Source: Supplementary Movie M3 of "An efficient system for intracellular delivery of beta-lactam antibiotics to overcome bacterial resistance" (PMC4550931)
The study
The authors couple penicillin G to short natural terpenes (geranyl or farnesyl), with or without an environmentally sensitive bond (SB), form nanoparticles from these conjugates, and test their toxicity, interaction with macrophages, drug release and activity against Staphylococcus aureus.

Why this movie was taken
It belongs to the cell internalisation experiments. Living RAW 264.7 mouse macrophages, not infected, were given GePenG-SB nanoparticles (geranyl, with the sensitive bond); the title card reads "after 5h". Green is BODIPY FL C12 cholesteryl ester, a dye mixed into the nanoparticles at 0.5%; it reports the dye, not penicillin itself. The grey image appears to be transmitted light. Single panel, confocal microscope, 63x objective, cells kept at 37 °C. Scale bar 20 µm. The frame interval is not given, and it is not stated whether successive frames are time points or focal planes.

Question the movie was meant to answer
At this stage of incubation, where is the green signal relative to the cells, and what form does it take?

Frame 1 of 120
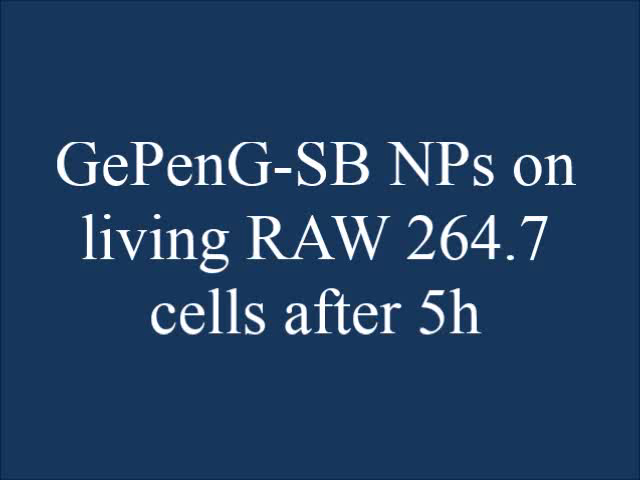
RAW 264.7 cells are mouse macrophages, professional engulfers that take up particles by phagocytosis, macropinocytosis and smaller-scale endocytosis. In such cells, cargo normally passes into endosomes that acidify and fuse with lysosomes, where hydrolases break it down. *Staphylococcus aureus* can survive inside macrophages, and penicillin G, a charged, hydrophilic acid, crosses their membranes poorly. Coupling it to geranyl makes a conjugate that assembles into nanoparticles, which the cell could carry inward by endocytosis; the sensitive bond is presumably meant to release the drug once it meets intracellular conditions such as low pH or enzymes.

The experiment asks where the BODIPY cholesteryl ester carried by these particles ends up. Discrete spots inside the cell would fit endosomes or lysosomes, a rim would suggest particles or dye held at the plasma membrane, and a diffuse signal would suggest dye spread through internal membranes. Because the dye is a lipid, it could also leave the particles, enter membranes or collect in lipid droplets, so it cannot by itself locate penicillin.

The cells' state cannot yet be judged: this frame is only the title card, stating that living, uninfected macrophages have had 5 h with GePenG-SB nanoparticles, long enough for uptake and lysosomal delivery in many macrophage studies.

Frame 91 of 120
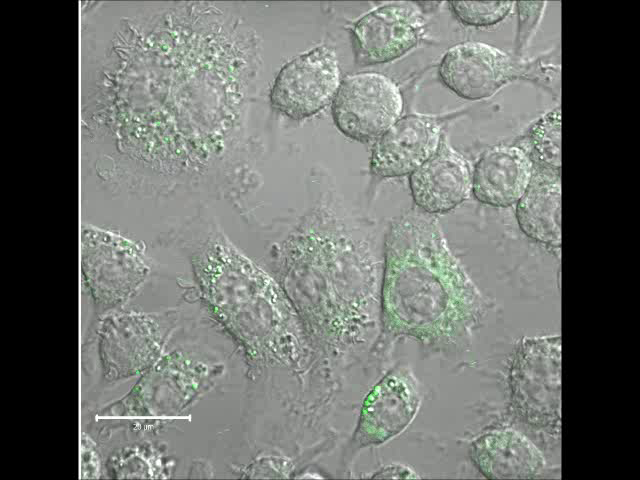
By about 5 h the macrophages hold the BODIPY cholesteryl ester almost entirely inside their cytoplasm, and the medium between cells is nearly free of labelled spots. That fits uptake of the nanoparticles rather than simple sticking to the surface; in the paper's 2 h movie of the same particles, labelled spots still lie between the cells. In many cells the dye sits in discrete spots around the nucleus or toward the cell edge, several coinciding with round, refractile vesicles, and in one compact cell as a row of bright bodies. The nuclei stay largely dark, and no continuous rim marks the plasma membrane. The spots are probably endosomes or lysosomes, but lipid droplets storing the dye would look similar without an organelle marker.

The cells differ widely. One spread cell carries a fine-grained haze around its nucleus, and a smaller cell at the top edge a similar, weaker one, suggesting dye redistributed into internal membranes such as the ER; several rounded neighbours hold little. Uptake or later lipid handling therefore varies between cells. Most cells remain attached with intact outlines, and some are well spread with ruffled edges, so there is no obvious widespread damage. This single view cannot show vesicle movement or penicillin release.

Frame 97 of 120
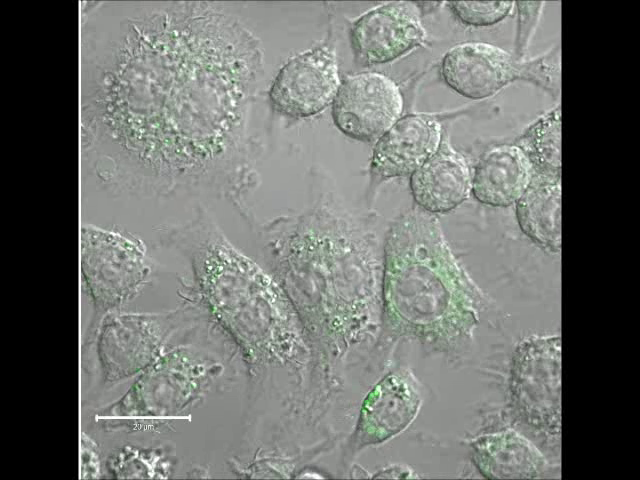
The macrophages keep remodelling their edges while the BODIPY dye stays in the cytoplasm. The cell with diffuse signal forms a curled membrane fold at one corner, which persists and changes shape. The large spread cell's fringe of short projections gives way to a broader, thin skirt, and a rounded cell gains ruffles at one end. Such local changes in different directions fit living cells imaged over time, with actin probably driving the protrusions, though a focus shift may contribute. In other macrophages, closing ruffles can take in fluid as macropinosomes, but no labelled particle is seen entering here.

The spots keep their general arrangement, and the compact cell below holds its bright cluster, so most label appears stably stored rather than redistributing quickly. In the diffuse cell, a round vacuole without obvious dye becomes clearer near the nucleus, so not every vacuole carries label. Its diffuse signal weakens, but photobleaching or focus could explain that without dye loss.

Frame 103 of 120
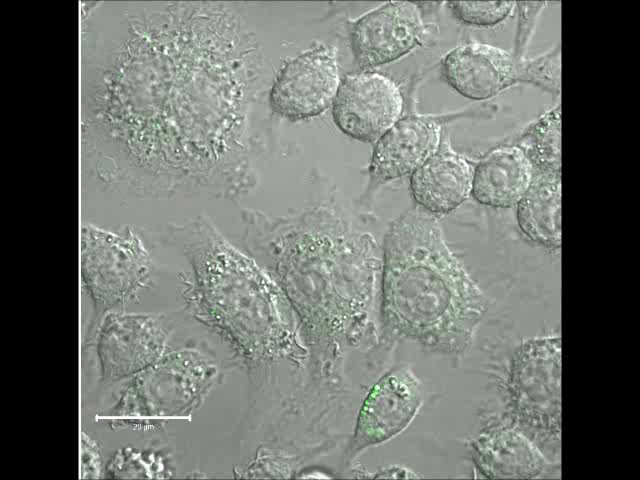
The macrophages keep reshaping their thin margins while their bodies stay put, as expected of attached, living cells with active actin. The diffuse cell largely loses its corner fold and now bears short projections along that side, while the binucleate cell beside it gains curled folds and its elongated neighbour a curved one at its lower end. The large spread cell's skirt breaks up into fine projections again, so these protrusions are short-lived. No labelled vesicle can be seen forming from a ruffle.

The BODIPY dye dims in every well-labelled cell, and many refractile vesicles remain where their label has faded. The loss is shared by cells with very different dye patterns and the cells stay equally sharp, so photobleaching is more likely than export, breakdown or a general focus shift. Video compression adds to the latest drop, particularly for weak haze, so its exact size should not be read as biology. In the compact cell the row of separate round bodies seen from the start keeps its place along one side, supporting stable storage in vesicles or lipid droplets. The diffuse cell's nucleus still excludes the dye.

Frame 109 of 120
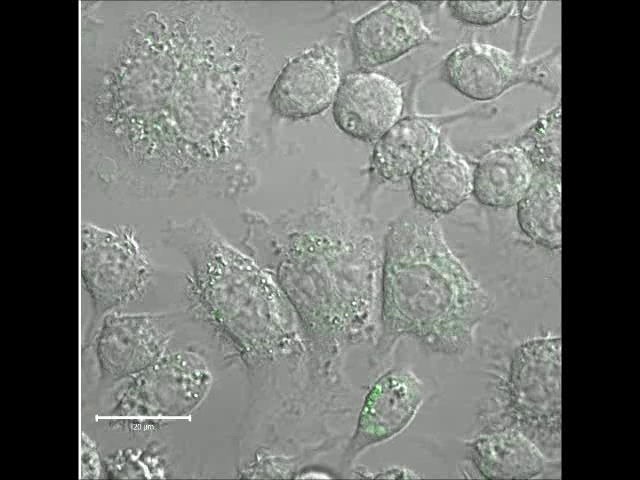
The macrophages keep turning over their thin margins while the BODIPY dye stays in the same cytoplasmic compartments. The elongated cell draws in the curved fold at its lower end and shows fine spikes along the nearby edge, and the binucleate cell's curled side folds flatten. Actin-driven ruffling probably underlies this, with no labelled vesicle seen pinching off.

Two vacuoles outlast these edge changes. In the diffuse cell, the clear, unlabelled vacuole beside the nucleus, about 3 µm across, loses some contrast but stays in place, and a cell at the top edge keeps a ring-like vacuole of similar size beside its nucleus. Both therefore look like standing compartments rather than macropinosomes that form and shrink as quickly as the ruffles, although their contents are unknown.

In the compact cell, the bright bodies are crowded, but several can still be told apart along the row, so nothing shows them fusing. Dye in the diffuse and other cells falls only slightly, which argues against rapid clearance, although compression smooths small changes here.

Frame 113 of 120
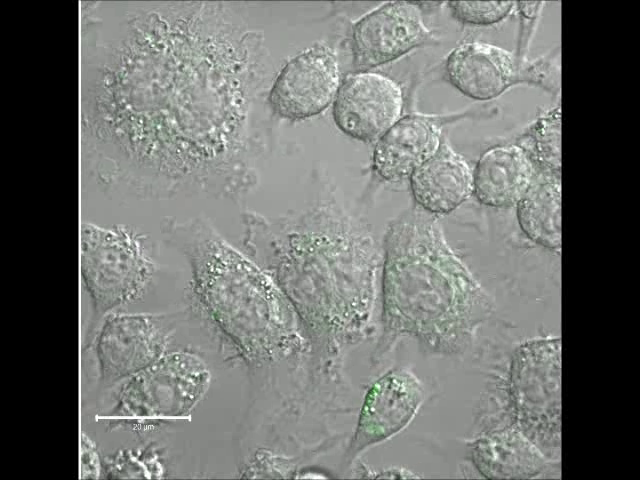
The macrophages keep the BODIPY dye in the same cytoplasmic stores while their thin margins turn over around them. The diffuse cell's ring-like vacuole, without obvious dye, remains in the extension beside the nucleus, and the cell at the top edge still holds its own. Their persistence means neither is a newly formed macropinosome, and no ruffle is seen closing to make another.

In the compact cell, the crowded row still shows separate round bodies, which supports clustering of stable vesicles or lipid droplets over fusion. The diffuse cell's dye still surrounds a dark nucleus, only slightly fainter. The large spread cell shows curled folds along part of its margin, so it is still reshaping its membrane. One rounded neighbour's vacuole, with a refractile inclusion but little dye, persists too. Several compartments are thus longer-lived than the ruffles at the cell surface.

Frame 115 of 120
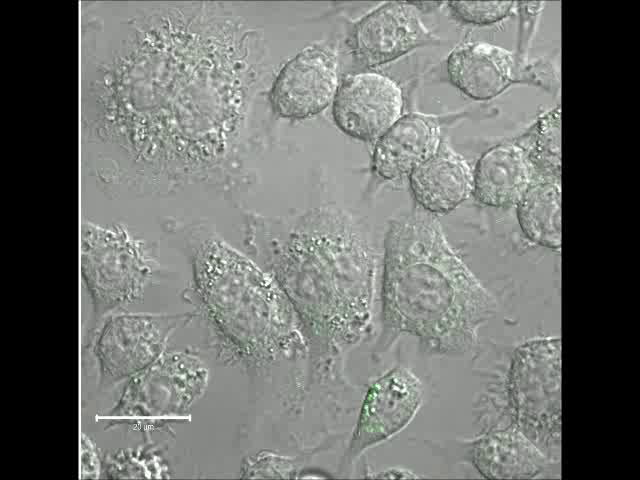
The macrophages keep the BODIPY dye in their cytoplasm, but it is now faint nearly everywhere except in the compact cell. In the diffuse cell, the signal around the nucleus is reduced to a weak haze, while the compact cell's bodies, though dimmer too, stay visible along the same side. Thinly spread dye reaches the limit of detection sooner than dye packed in vesicles or droplets, so a similar loss could hide one and spare the other. Compression adds to this latest drop and makes the haze patchy, so the patches are not membrane structure. Cells of different types dim together while their outlines and vesicles stay sharp, which favours bleaching over a focus shift or rapid export.

The diffuse cell's ring-like vacuole persists, still without obvious dye, and the rounded neighbour's vacuole keeps its refractile inclusion.

The diffuse cell's margin has pointed corners with a concave edge between them, and the large spread cell bears curled projections, so membrane remodelling continues.

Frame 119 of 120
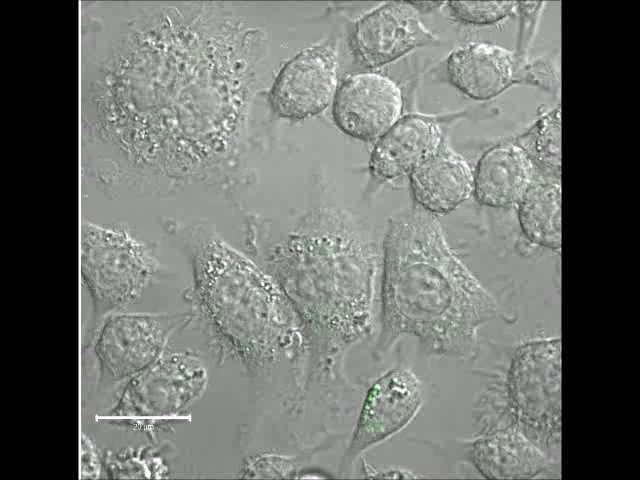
The macrophages end the sequence with the BODIPY dye still in their cytoplasm, while their margins continue to shift. Where the elongated cell meets its binucleate neighbour, a bright refractile patch fades and leaves a line of small vesicles along the border. That patch was probably a surface fold that flattened or left focus; nothing shows it being internalised. The fold at the elongated cell's lower end bends into a hook. In the binucleate cell, vesicles keep their two groups at opposite ends of the nuclear region, shifting only locally, so no directed transport can be read from them.

The compact cell keeps its row of bodies, slightly dimmer, and the diffuse cell its faint haze around a dark nucleus. The diffuse cell's unlabelled ring-like vacuole is harder to outline but still present.

Overall, the dye is intracellular, as spots or haze, with no continuous surface rim and almost none in the medium. That fits nanoparticle uptake, but it does not show where penicillin is or whether it has been released.

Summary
Macrophages engulf material and normally pass it through endosomes to lysosomes. The geranyl coupling packs penicillin G into nanoparticles that could use this route. The lipid dye can also leave the particles for membranes or lipid droplets; in macrophages, cholesteryl esters delivered with lipoproteins are hydrolysed in lysosomes and the cholesterol is re-esterified into droplets (PMC4717859).

After about 5 h with particles, much uptake has already happened and no entry event is seen. From frame 91 the BODIPY ester lies in the cytoplasm: as spots in many cells, a row of bright bodies in the compact cell and a haze around the nucleus in one spread cell and, more weakly, a cell at the top edge. Only ten distinct views follow, each held for three frames. Through them the cells stay attached while thin margins, folds and spikes change, probably through the spontaneous, actin-driven ruffling known in macrophages (PMC4823870). Several unlabelled or weakly labelled vacuoles and the compact cell's row persist throughout. The dye keeps its broad arrangement but dims in all well-labelled cells. The cells stay sharp, so bleaching probably explains much of this; video compression exaggerates the drops at frames 103 and 115, especially for the haze. Redistribution or export is not excluded. Frame intervals are unknown, so no rates can be given.

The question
The dye is mainly in the cytoplasm, outside the nuclei, with no continuous rim at the plasma membrane and almost no spots in the medium. It takes two forms: discrete spots, often on or beside refractile vesicles, and a diffuse haze around the nucleus. Several rounded cells hold little. Frame 91 shows this best, before the dye fades; frame 119 shows the same pattern, fainter.

The movie answers the question partly. Position and form are clear, and fit internalisation, but single views cannot exclude some particles on the upper or lower surface. Without markers, endosomes, lysosomes and lipid droplets cannot be told apart, and penicillin is not tracked.

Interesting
First, neighbouring cells handle the dye differently: haze in two, concentrated bodies in others. The haze could be dye released into the ER and other membranes, or reflect an altered cell state. The difference is clear at frame 91, its cause uncertain; the haze's apparently faster fading is not reliable evidence of a different fate. ER, lysosome and lipid-droplet markers, a viability dye and free-dye controls would test it.

Second, the large spread cell and the binucleate cell contain many refractile vesicles, several labelled, while many rounded neighbours have little dye. Size, cell-cycle state or fusion might alter uptake; confidence is low because one focal plane samples flat and round cells differently. Whole-cell z-stacks with a DNA stain, normalised to cell volume, would test it.

Third, one rounded cell keeps a vacuole with a refractile inclusion but little dye from frame 91 to 119, and the diffuse and top-edge cells keep clear ring-like vacuoles while their edges remodel. These could be older phagosomes or slowly maturing compartments that the particles do not reach. Their persistence is fairly sure, their identity a guess. LAMP1 and pH probes, with untreated cells, would test it.

